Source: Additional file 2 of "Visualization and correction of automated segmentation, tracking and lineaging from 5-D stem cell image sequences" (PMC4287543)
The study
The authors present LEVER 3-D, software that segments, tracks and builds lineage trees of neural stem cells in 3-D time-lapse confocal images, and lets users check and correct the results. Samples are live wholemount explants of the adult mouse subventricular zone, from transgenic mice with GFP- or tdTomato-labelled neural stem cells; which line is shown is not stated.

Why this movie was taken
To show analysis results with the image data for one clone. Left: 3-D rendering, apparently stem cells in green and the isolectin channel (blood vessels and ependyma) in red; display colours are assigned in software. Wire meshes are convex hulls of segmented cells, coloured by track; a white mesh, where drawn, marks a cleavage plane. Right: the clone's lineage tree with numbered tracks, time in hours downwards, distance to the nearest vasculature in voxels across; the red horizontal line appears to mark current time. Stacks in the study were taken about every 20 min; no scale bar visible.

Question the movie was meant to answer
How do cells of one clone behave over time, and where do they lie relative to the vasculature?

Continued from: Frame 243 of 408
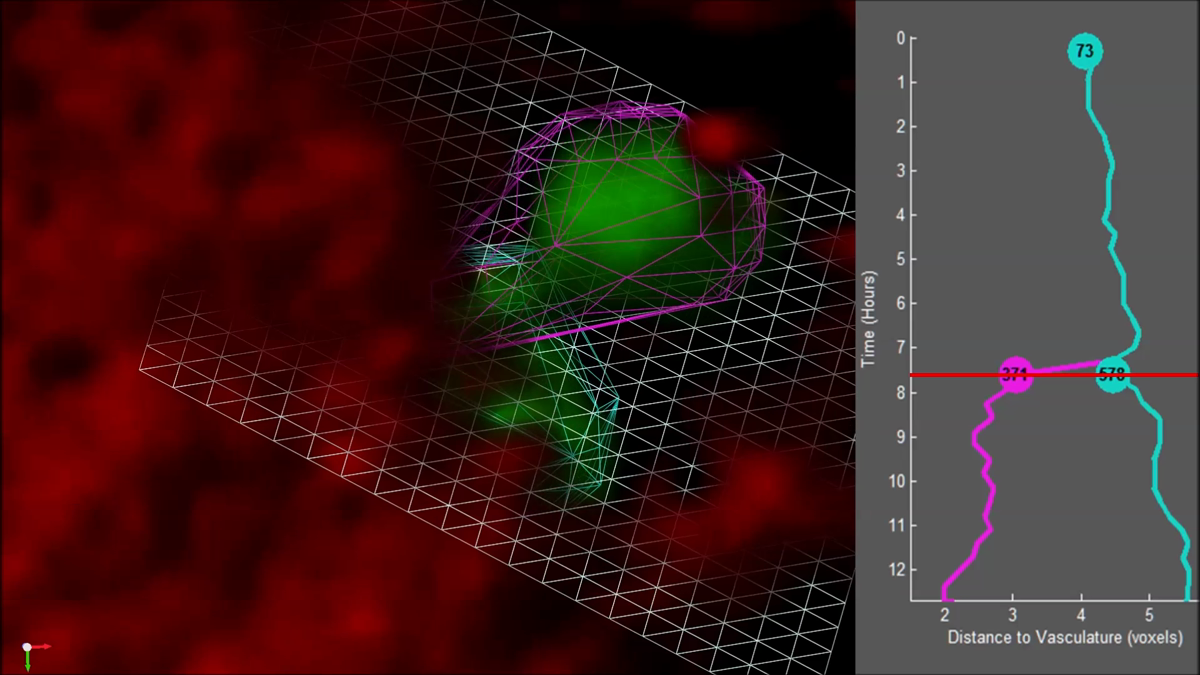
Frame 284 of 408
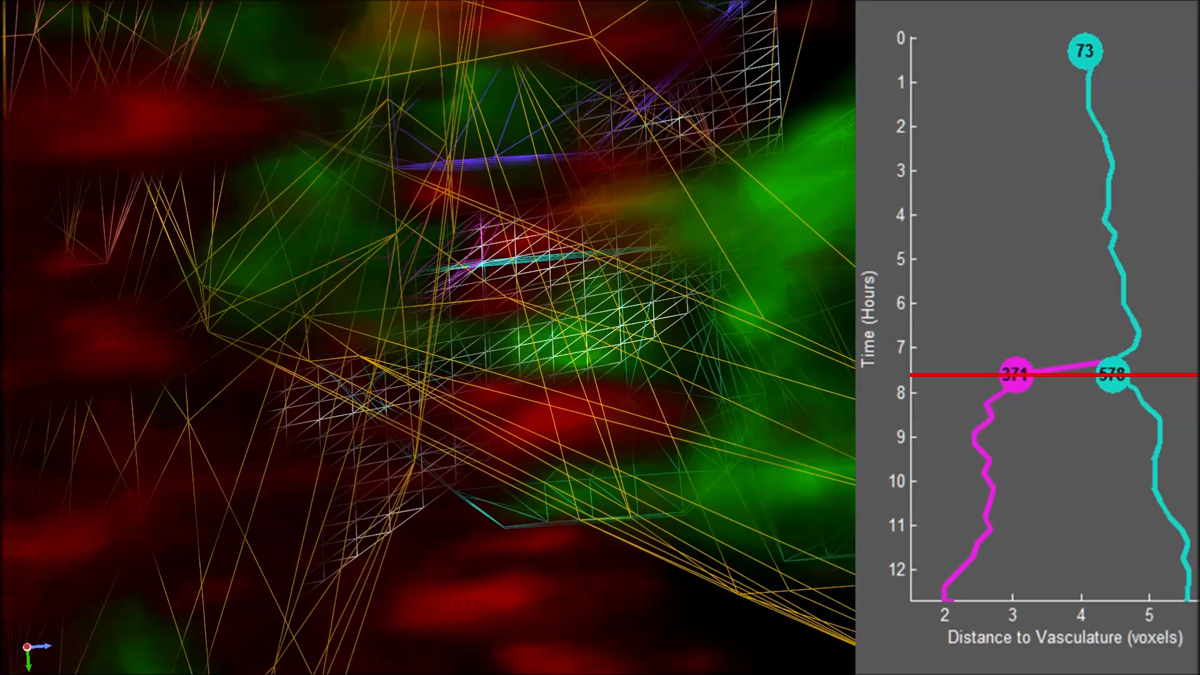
The clone is still held at about 7.6 h, so neither daughter moves. Daughter 578, only broken dim patches at first, reappears as a broad, strongly reporter-labelled body beyond the cleavage plane, fades, then returns, looking at least as large as 371. Changes this quick at one time point must come from viewing depth and overlap, so the last view's brightness reversal says nothing about reporter inheritance either.

The compact isolectin-labelled spots beside 371 lengthen into streaks across its body as the view turns. In the final side-on view, many isolectin patches stretch in the same direction, along what appears to be the imaging depth axis. Axial blur therefore probably explains much of the streaking, weakening my idea of a vessel segment turning end-on. Spots crossing 371 still do not prove contact.

By the end the view seems to lie inside the tissue: neighbouring labelled cells and large hulls crowd around the daughters' partial outlines, so cell identities and contacts there cannot be assigned confidently.

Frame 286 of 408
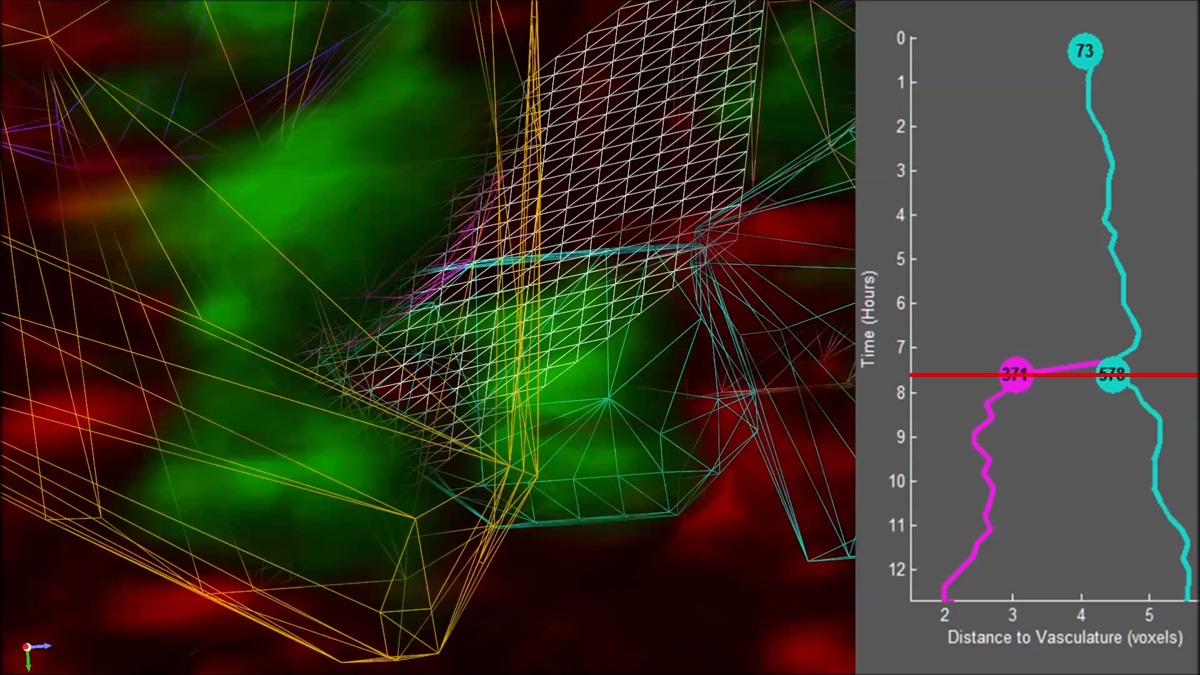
The clone is still held at about 7.6 h, so neither daughter moves, but the turning view separates 578 from its crowded surroundings. At first only parts of the daughters' outlines can be followed, and a large reporter-labelled neighbour then covers much of the area. Next, a broad labelled body appears against the cleavage plane, inside a hull that is probably 578's. The neighbour now lies to one side, across a dimmer gap, so their earlier merging was at least partly overlap in depth rather than shared cytoplasm.

The body fills the lower part of its hull, while the upper corner away from 371 is mostly dark or crossed by isolectin signal. That is not the corner holding the arm, which should lie on the side facing 371, where the plane and the neighbour crowd the view. The arm therefore cannot be judged cleanly from here. Little of 371 shows beyond the plane, so this view adds nothing on sister size or fate.

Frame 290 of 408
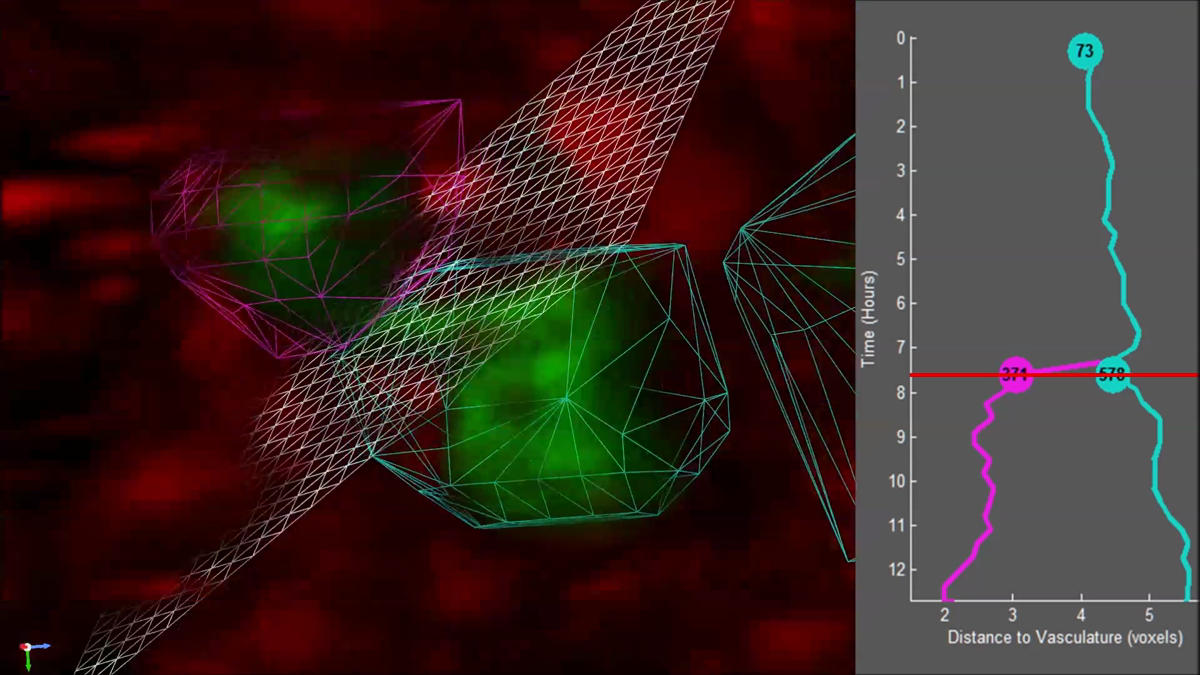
The clone is still held at about 7.6 h, so neither daughter moves; the turning view now shows the sisters as two separate bodies on opposite sides of the computed cleavage plane. Daughter 371 emerges where the large labelled neighbour had been, as that cell sweeps away much faster than 578 shifts. The neighbour was therefore in front of 371, not merely beside 578 as I implied.

The sisters' hulls still nearly meet at the plane, as expected soon after division. The arm of 578 comes back into view, pointing across the plane toward the near tip of 371's hull, so the turn returns it to the position it held when the daughters were first separated. A dimmer zone still divides the brightest regions, so a thin connection is possible but not resolved. Daughter 371's signal is concentrated in one part of its hull, while 578 fills much of its own. Given the earlier reversals, this is not evidence of unequal inheritance.

One isolectin-labelled spot overlaps 371's edge near the plane, and others form parallel streaks beyond it. Axial blur remains likely, and vessel contact stays unproven.

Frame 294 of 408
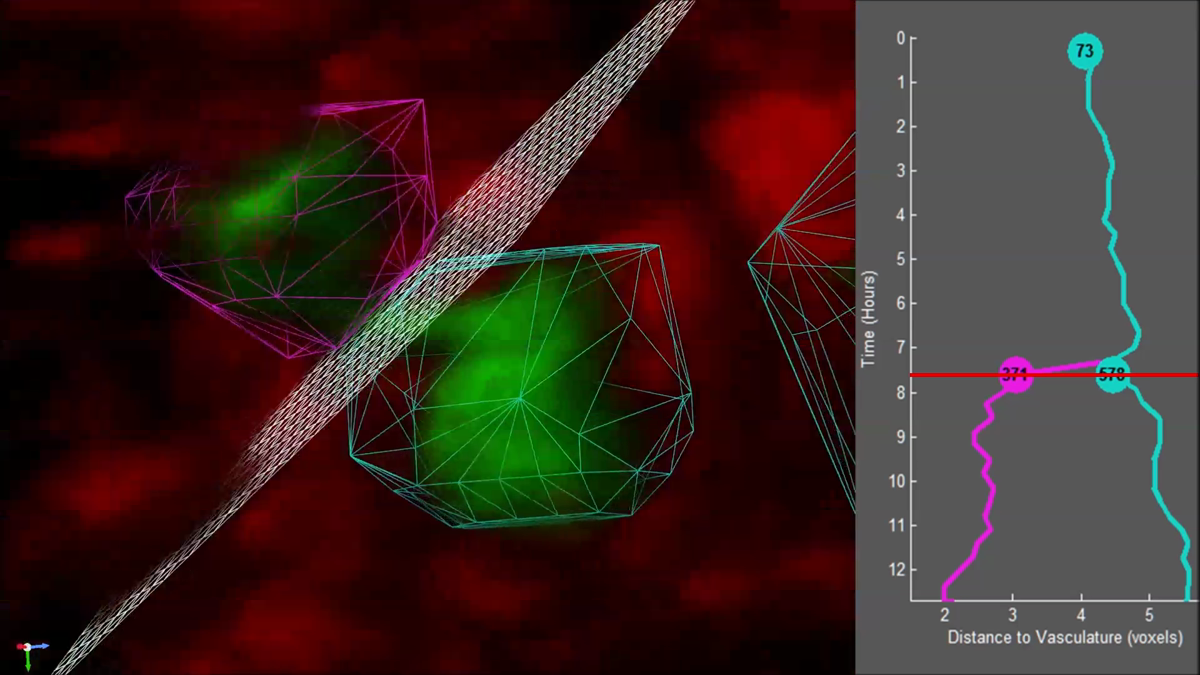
The clone is still held at about 7.6 h, so neither daughter moves; the cleavage plane turns almost edge-on, giving a clear view of the sisters on opposite sides. Their hulls nearly meet at one place along it. The arm of 578, foreshortened here into a blunt, dimmer shoulder, reaches toward that place, but 371's brightest signal lies well back from it. Only faint signal spans the gap. It could be cytoplasm left near the division site or blur from the two tips, and no distinct bridge is resolved.

Daughter 371's compact bright patch opens into an oblique ridge within a dimmer body, while 578's darker pocket gives way to a more evenly filled profile. These are new projections of uneven reporter signal, not elongation or filling.

Isolectin signal emerges along 578's far upper edge, partly inside its hull, where I had described mostly darkness. The hull may enclose non-cell space there, or the signals may overlap in depth. With 578 plotted at about 4.5 voxels from vasculature, this apparent closeness does not establish vessel contact.

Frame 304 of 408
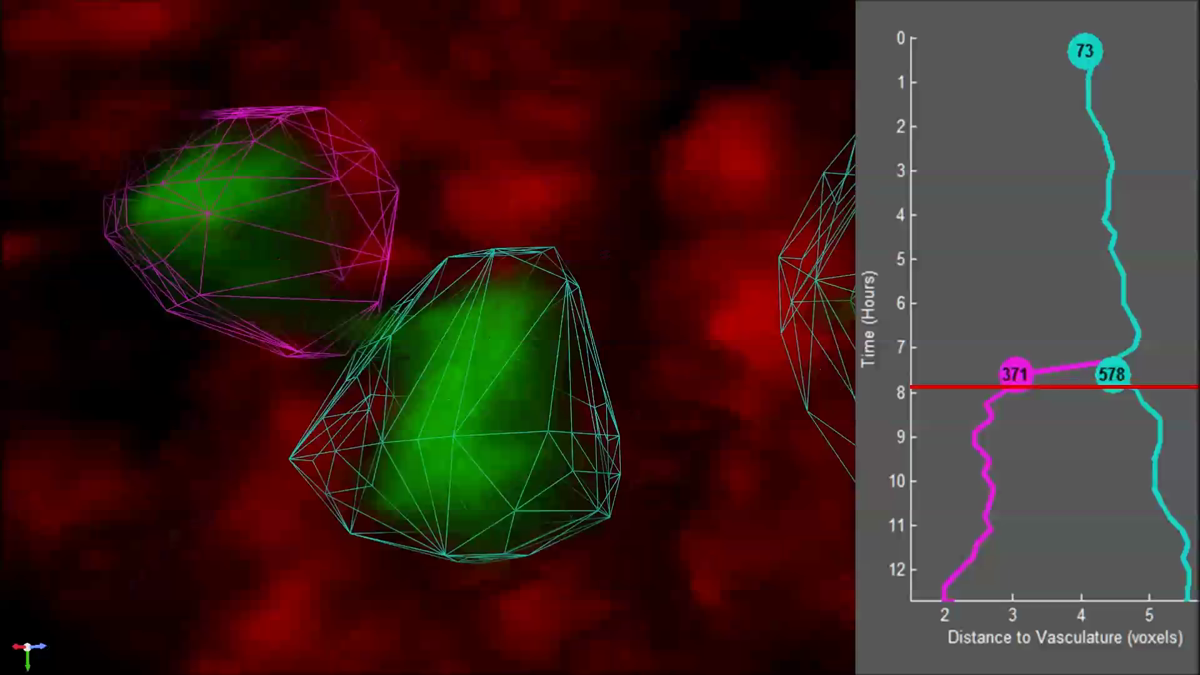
The clone resumes after the long hold: the daughters reach about 7.9 h, their first visible time step since division, and remain separate bodies with their hulls nearly touching. Their plotted distances to the vasculature diverge slightly, 371 to about 2.9 voxels and 578 to about 4.8, too little to show directed migration. The cleavage plane disappears, probably because it is drawn only for the division time point.

Both daughters change outline in this single step. Daughter 578 becomes a more tapered, oblique body and its arm toward 371 is no longer a distinct projection, but a faint, unbroken haze of reporter still spans the meeting point. That would fit a thinning connection between sisters whose abscission is not complete; in embryonic cortical explants, stem-cell abscission takes roughly 50 to 60 min after the midbody forms [PMC9603694]. A real midbody is much finer than this haze, so blur between two close tips could look the same, and resampling noise also contributes, since the neighbour's hull changes too.

Before time advanced, a small turn separated the isolectin signal from 578's far upper edge, so that overlap was mainly one of depth rather than contact.

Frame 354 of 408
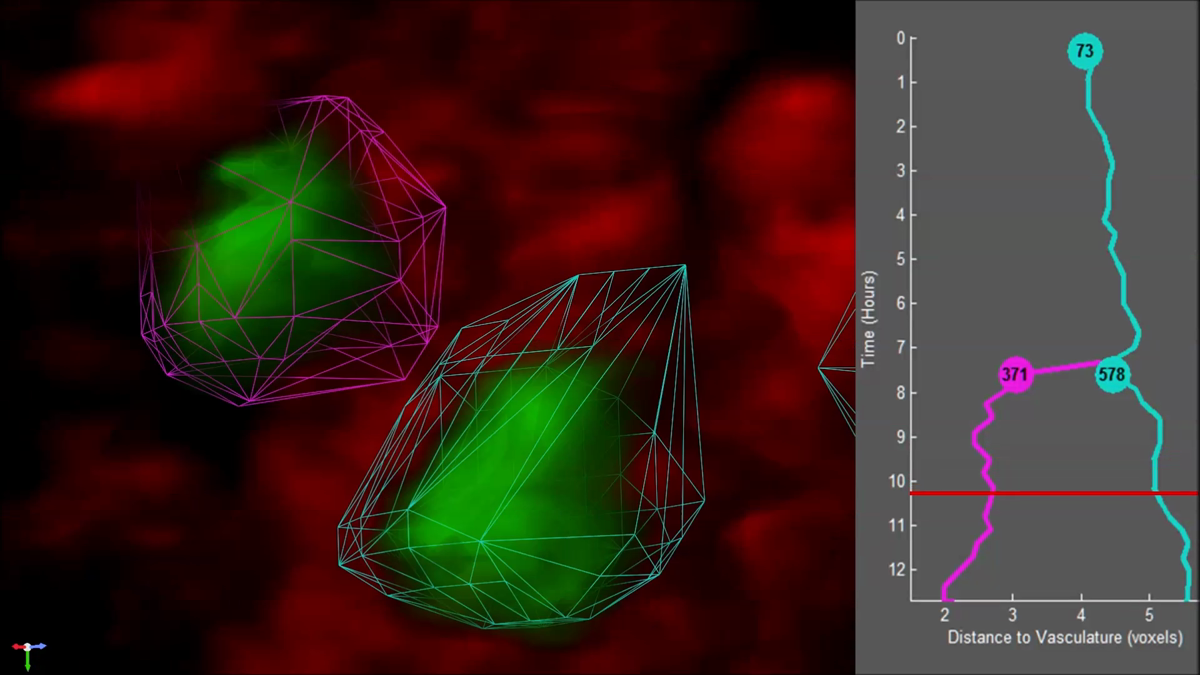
The daughters behave as in early interphase from about 7.9 to 10.3 h: they stay close, reshape continually and show no further division. That is expected rather than a sign of quiescence, since G1 alone takes about 5 to 7 h in cultured activated stem cells from this region [PMC4759590]. Daughter 578 reaches about 5.2 voxels from the vasculature by 8.6 h and then nearly holds. Daughter 371 dips to about 2.5 by 9 h and returns to about 2.7. The vascular offset set at division is thus kept and slightly widened. Both bodies and the nearby tissue shift in roughly the same direction, so explant drift contributes, but 578 moves about twice as far as 371.

Daughter 578 is briefly waisted, then fuller and finally tapered; 371 broadens before its upper edge becomes notched beside an isolectin-labelled patch. Cortical remodelling could do this, though overlap in depth and axial blur add uncertainty.

The signal joining the sisters fades stepwise: a faint continuous haze at 8.1 h is weaker at 8.4 h and broken by about 8.9 h. A small labelled spot stays on 371's side of the meeting point until about 9.7 h, then is lost as the gap opens. Separation of a last connection, with a tip drawn back into 371, would fit this timing of roughly an hour and a half from division. Blur and changing depth could imitate it.

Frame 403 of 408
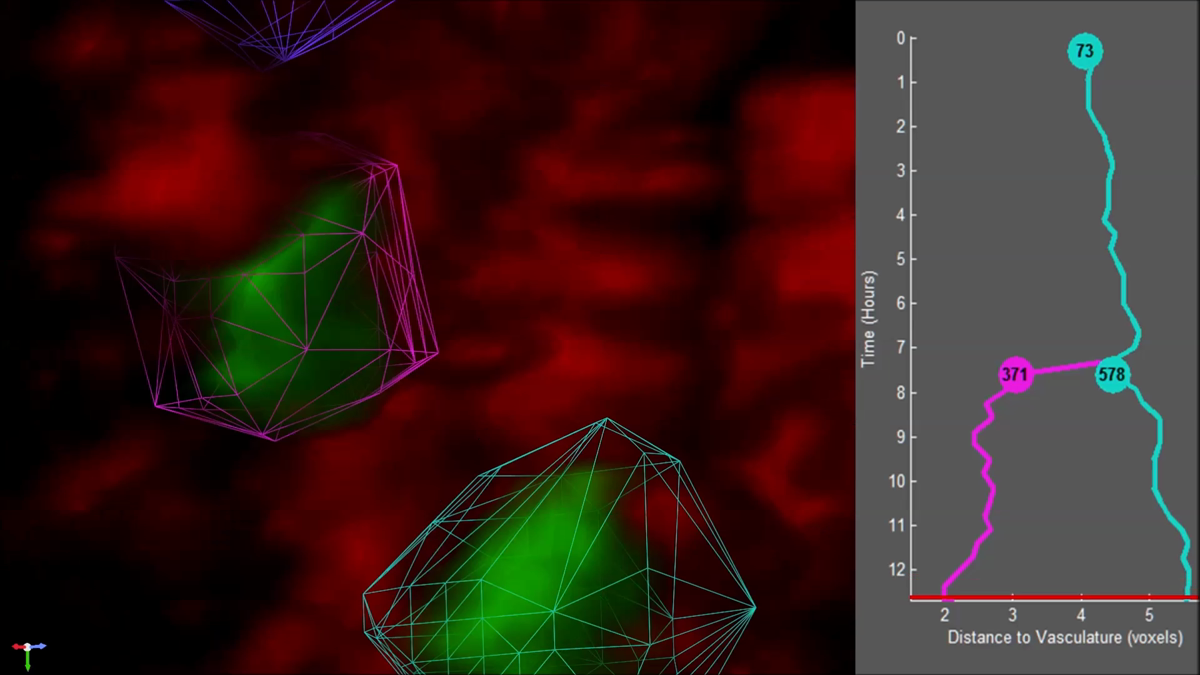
The sisters move farther apart in relation to the vasculature between about 10.3 and 12.6 h, and neither divides again. Daughter 578 goes first, from about 5.1 to 5.6 voxels by 11.2 h, then nearly holds; 371 stays near 2.7 until about 11 h, then falls to about 2.0 by 12.3 h. Their offset thus grows from roughly 2.4 to 3.6 voxels. Both cells and nearby isolectin-labelled tissue drift together, but 578 shifts about twice as far as 371, so the gap between the sisters also widens.

Daughter 371 fades sharply between about 10.3 and 10.8 h: its brightest signal drops by more than a third, and its bright area stays about half what it was. Over the same hours an isolectin-labelled patch beside it grows brighter, and the notch becomes a concave flank facing that patch. The hull of 371 continues beyond this flank and is dimmed there, so the patch is probably lying in front of part of the cell rather than indenting it. Moulding against a vessel is possible but not shown, and contact is unresolved. An isolectin-labelled spot also appears inside 578's hull despite its larger plotted distance, so overlap remains a poor guide.

The late divergence makes active repositioning more plausible than I allowed, but one clone without fate markers cannot link position to fate.

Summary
The adult subventricular zone keeps neural stem and progenitor cells among blood vessels and ependyma. In other work, endothelial ephrinB2 and Jagged1 restrain proliferation on contact [PMC6581678], while basement-membrane laminin supports adhesion and proliferation [PMC5156690]. None of these signals was measured here.

Track 73 stayed a single cell until about 7.2 h, 4.1 to 4.9 voxels from vasculature. Its visible body enlarged and became pear-shaped by 5.25 h, then blockier. At about 7.4 h it was drawn out into two unequal, joined lobes. By 7.6 h daughters 371 and 578 lay on either side of the computed cleavage plane, about 3.0 and 4.5 voxels from vasculature. The clone was then held at that time while the view turned once around, so the reversals in size and brightness were optical.

From 7.9 h both daughters reshaped without dividing, and a faint signal between them faded over the next one to two hours. After about 10.3 h their offset grew, reaching roughly 2.0 and 5.6 voxels by 12.6 h. The opening view most resembles the stack near 12.4 h, so it probably showed the daughters, not the founder.

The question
The movie answers partly. This clone made one division, and its two daughters survived, reshaped and stayed near each other for five hours. That is too short to read quiescence from the lack of a second division: activated stem cells in culture take about 13 to 16 h per cycle [PMC4759590]. Frame 144 shows the founder part-way through dividing, and frames 149 and 290 show the daughters on opposite sides of the cleavage plane; the tree beside frame 403 shows 371 ending nearer the vasculature and 578 farther away.

Most of their initial offset appeared across the division step, and later divergence widened it. Vessel contact is unresolved: isolectin also marks ependyma, axial blur is strong, and voxel distances have no visible physical scale. Explant drift and segmentation changes limit claims of active migration. One clone without fate markers cannot show a general rule or link position to fate.

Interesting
First, the sisters' vascular offset arose at division, then persisted and grew. Oriented division might place one daughter nearer vessel signals. I am fairly sure of the plotted offset, but unsure of its cause. Many clones could be compared with randomised division axes, with spindle, vessel-specific and later fate markers.

Second, a labelled arm of 578 lay at the sisters' meeting point at 7.6 h, best seen just before frame 209 and again near frame 287. A faint haze there was continuous to about 8.1 h and broken by about 8.9 h. This would fit a connection left from the joined stage at 7.4 h and then cut, on a scale like the roughly one-hour abscission of embryonic cortical stem cells [PMC9603694]. My confidence is moderate for the arm and low for the cause, since depth blur could join two close tips. Membrane and midbody labels imaged every one to two minutes would separate these.

Third, 371 lost much of its visible signal between 10.3 and 10.8 h and gained a concave flank beside a brightening isolectin-labelled patch. The patch probably moved in front of the cell, as the cell's hull continues beyond the flank, but moulding against a vessel is not excluded. Its plotted distance began to fall soon afterwards. Higher axial resolution with membrane and laminin labels would tell overlap from contact.

